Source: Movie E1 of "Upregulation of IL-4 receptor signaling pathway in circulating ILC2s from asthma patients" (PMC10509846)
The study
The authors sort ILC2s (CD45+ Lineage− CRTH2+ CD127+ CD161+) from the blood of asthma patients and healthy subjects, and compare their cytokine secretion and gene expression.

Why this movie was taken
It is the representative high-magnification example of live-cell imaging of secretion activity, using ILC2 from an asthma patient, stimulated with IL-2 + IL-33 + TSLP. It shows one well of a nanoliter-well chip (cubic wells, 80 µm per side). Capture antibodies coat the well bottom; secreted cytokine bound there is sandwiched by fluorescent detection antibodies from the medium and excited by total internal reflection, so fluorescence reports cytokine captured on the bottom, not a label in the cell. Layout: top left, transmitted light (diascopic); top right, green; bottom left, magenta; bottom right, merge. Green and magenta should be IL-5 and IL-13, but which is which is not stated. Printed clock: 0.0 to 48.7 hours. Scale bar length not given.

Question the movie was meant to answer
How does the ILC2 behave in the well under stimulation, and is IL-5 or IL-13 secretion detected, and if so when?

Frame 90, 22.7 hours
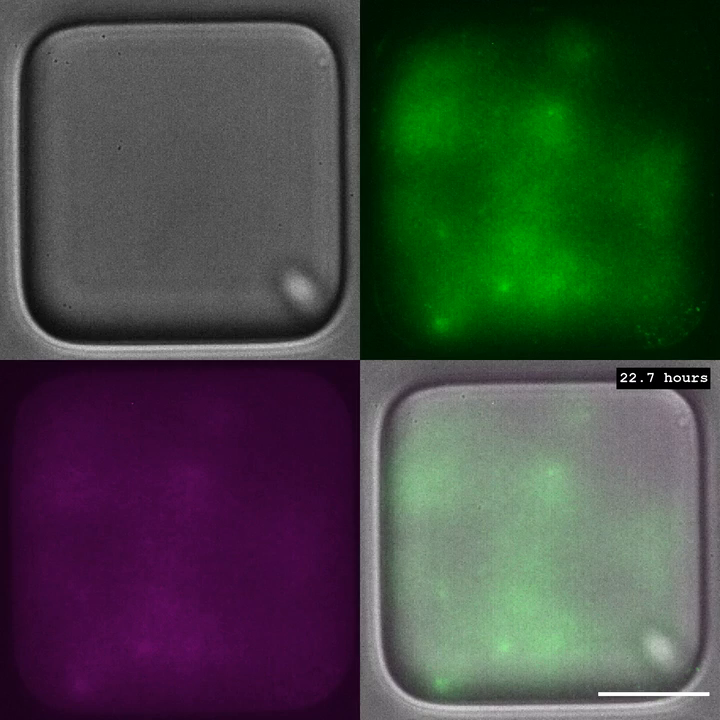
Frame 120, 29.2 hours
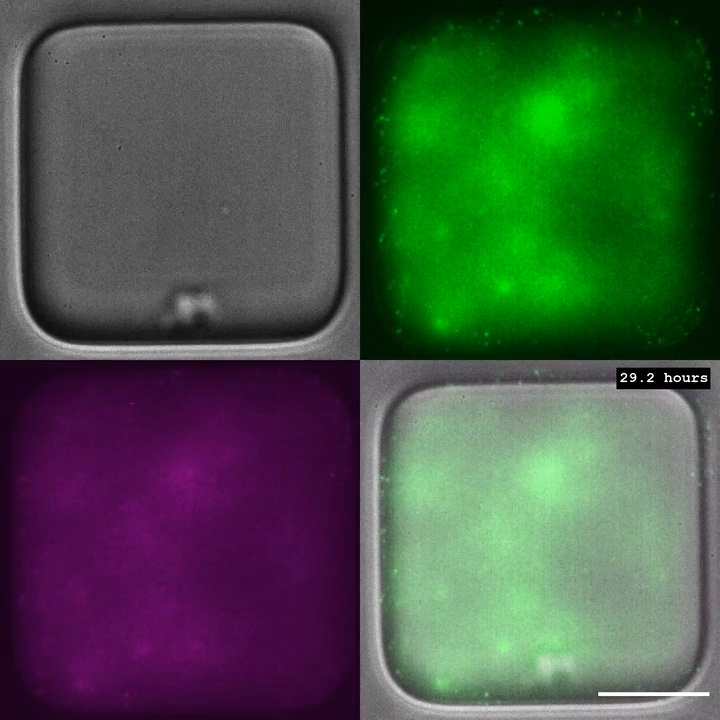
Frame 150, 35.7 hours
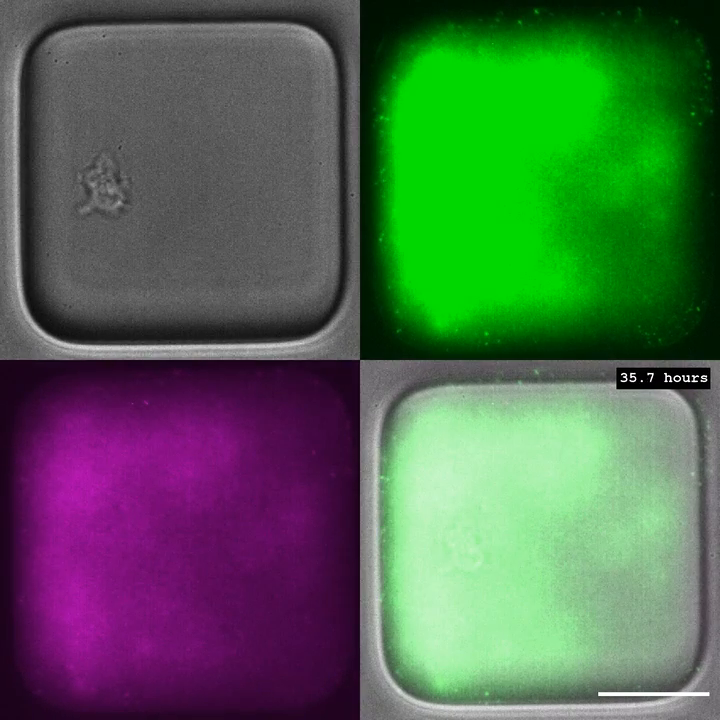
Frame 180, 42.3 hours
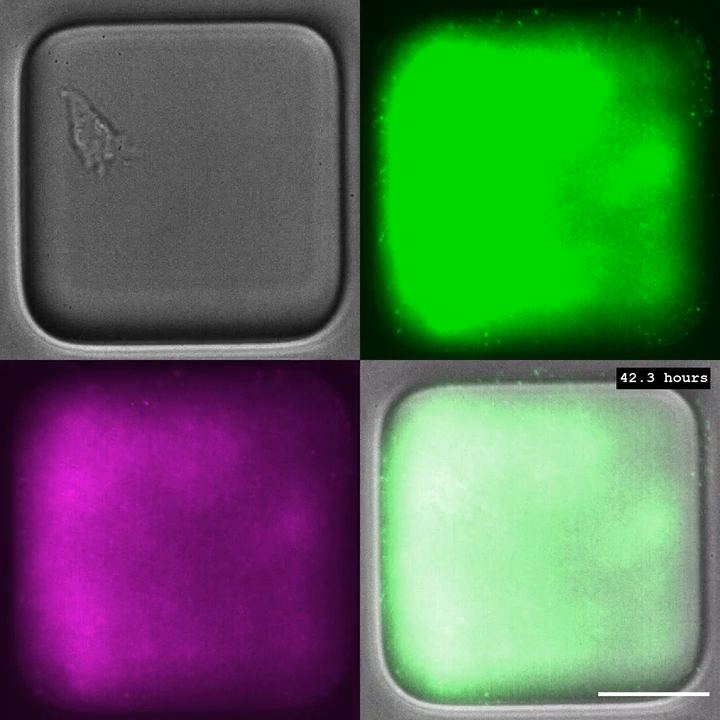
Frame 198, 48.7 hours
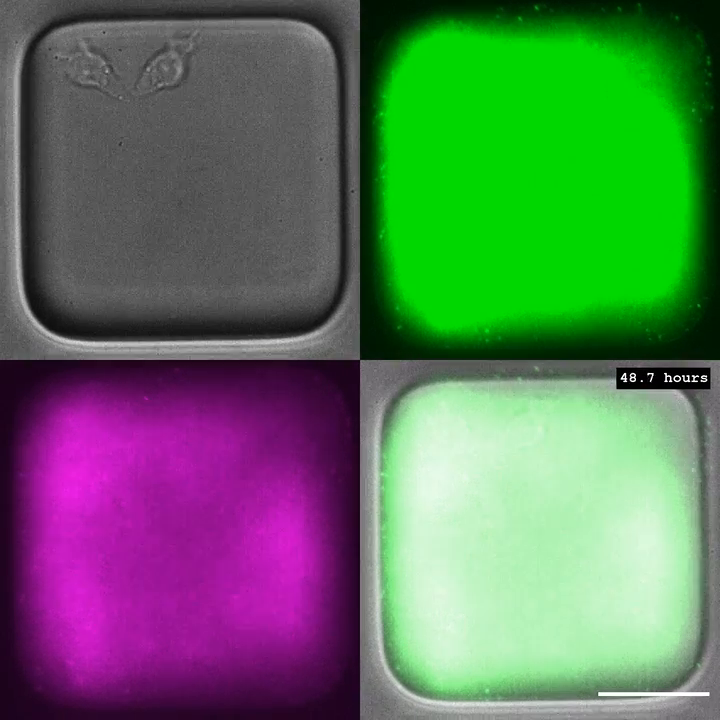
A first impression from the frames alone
Large cytokine deposit appears in the same interval as mitotic entry, away from the rounded cell. Seen: at 42.3 h the cell is elongated on its usual patrol side. At 43.6 h it is round in mid-well, and both channels have jumped at the opposite wall, tens of µm from it, with no comparable new focus under the round cell. By 44.9 h two cells lie beside that wall deposit. Established: secretory traffic and Golgi organisation are generally disrupted in mitosis, so output should fall. Inference: the cell crossed the well, released a strong pulse shortly before or at mitotic entry, then stopped releasing while round. This could be late-G2 secretion followed by mitotic silence. A motile cell that merely deposited on its way and rounded later would look similar, so the cell-cycle coupling is a guess. It differs from the known point that secretion and division share a lineage.

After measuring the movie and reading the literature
Cytokine patch near dividing ILC2 likely ordinary deposit
In one human ILC2, a new patch of captured cytokine appeared beside the well wall in the same 1.3-hour gap in which the cell crossed the well and rounded up to divide, but four of 30 other gaps gained more cytokine overall, so this single division does not show a link between secretion and the cell cycle.

The claim rests on one division of one cell, and its decisive test (minute-scale secretion aligned to mitotic stages in many cells) cannot be run on these files.

Seen. Between 42.3 and 43.6 h an elongated ILC2 at upper left becomes a large round cell in mid-well; at 44.9 h two cells lie end to end near the right side. Division is inferred from shape. In the same step a new patch forms at the right side, peaking at +58 magenta levels 29 µm from the round cell, with green rising there too. Magenta is IL-13 and green IL-5 by Fig 3A. The 198 frames contain 34 images, so 'same interval' means within 1.3 h.

Is output tied to the cell cycle? The mean IL-13 gain in this step ranks 5th of 31 similar steps; three of the larger ones, at 30.5-34.4 h, had no division, and the fourth is the following step (7.76 against 7.73). Hourly gain had climbed from 1.3-1.8 to 4.5 by 39.7-41.0 h and held at 4.8-5.5 through division. There is no visible fall in the whole well. Against my reading, the local peak is first of 31 (58.4; next 54.9), its sharpness is exceeded in 2 of 13 other clear-peak steps, and only 3 of those 13 lie as far from the starting position. A brief local pulse is therefore quite possible; its link to G2 is untested.

Is distance from the cell unusual? Of 13 other steps with a clear deposit, 9 peak at least as far from the cell's end position, 5 as far from the nearer filmed position, and 4 as far from the straight path. So it is not rare, though not the rule. The clearest case is 39.7-41.0 h, 61 µm from either filmed position. Relative gain under the cell is as low in 4 of 13. It is not zero, and the patch's tail is higher towards mid-well than at most other angles, so 'stopped releasing while round' is not shown. Green is clipped over much of its panel.

Explanation. An active roaming ILC2 left a deposit and was then caught in mitosis (about 80%, inferred). A late-G2 pulse with mitotic silence gets about 8%.

Paper and literature. The source says ILC2s moved and gradually produced IL-5 and IL-13; it does not mention division, and Fig 3A skips these steps. Signal was averaged per well. Movie E2 cannot resolve cells. PMC10365996 already maps secretion around single-cell division at minute resolution in hybridomas, including a plateau before mitosis. What remains is one coarse ILC2 example. Low interest.

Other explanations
A. Late-G2 pulse then mitotic silence (first reader): about 8%. For: highest local peak of 31 steps, sharp focus, low relative gain under the round cell. Against: mean gain only 5th of 31; secretion had risen at least 2.6 h before the round image; relative under-cell gain is as low in 4 of 13 other steps; the next step gains just as much (7.76). Test needed: minute-scale imaging; silence shorter than 1.3 h is untested.
B. Release by the round cell in early mitosis: about 5%. Early-mitotic lysosomal exocytosis is known (PMC9090323), but the peak lies 29 µm away, and I know of no evidence here that IL-5 or IL-13 leaves that way.
C. Passive spread or edge trapping: about 6%. Peaks are not always at edges (a check maps) and this one falls smoothly from one focus; not modelled.
D. Display or illumination artefact: about 1%. The band outside the well edge stays at 35.6-36.5 while the focus rises, and both colours rise at the same place. Magenta tracks unclipped green at 34.4 h with r = 0.97, which does not itself prove linear display. The 18.4-22.7 h step (changed illumination) and the 44.9-48.7 h step are unreliable; dropping both leaves the result unchanged.

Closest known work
Nearest: PMC10365996 (opened, passages). Single hybridoma cells in plasmonic microwells, IgG mapped through division at minute resolution; one mother plateaued before mitosis, which the authors call consistent with downregulated transport in mitosis, and daughters secreted afterwards. Same: live secretion map around one division. Different: IgG, hybridoma, nearly immobile cells. What is left as new here: one coarsely sampled motile human ILC2 with IL-5/IL-13, no cell-cycle result.
PMC10482971 (opened, passages): same method on mouse and human ILC2s, onset and transient secretion; the passages found do not align secretion to division.
PMC9090323 (opened, passages): early mitosis raises lysosomal exocytosis in cell lines; different cargo.
PMC7867409 (not opened; abstract opening): uneven sharing of lytic granules in dividing CD8 T cells; related by topic only.
PMC4866375 (not opened): cytokine-producing CD4 T cells cycle faster; links lineage and cycling, not timing of release.

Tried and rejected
Automatic tracking picked walls or debris in several early steps; positions were re-done by eye. A check used one mid-point for the two daughters; a check uses each daughter, changing the 44.9 h distance from 12 to 5 µm. I had called off-cell deposits 'the rule' from end-position distance alone; distance to the nearer position (5 of 13) and to the path (4 of 13) does not support that, and it is withdrawn. Lowering the peak threshold to 10 and dropping the two long steps gives 6 and 5 of 17. Green was rejected for the under-cell test because of clipping. Radial gain around the round cell peaks at its centre, but on the slope of the wall deposit, so it is not counted either way. Movie E2 traces cannot be tied to divisions. Searches found no closer match; they cover only openly licensed titles and abstracts.

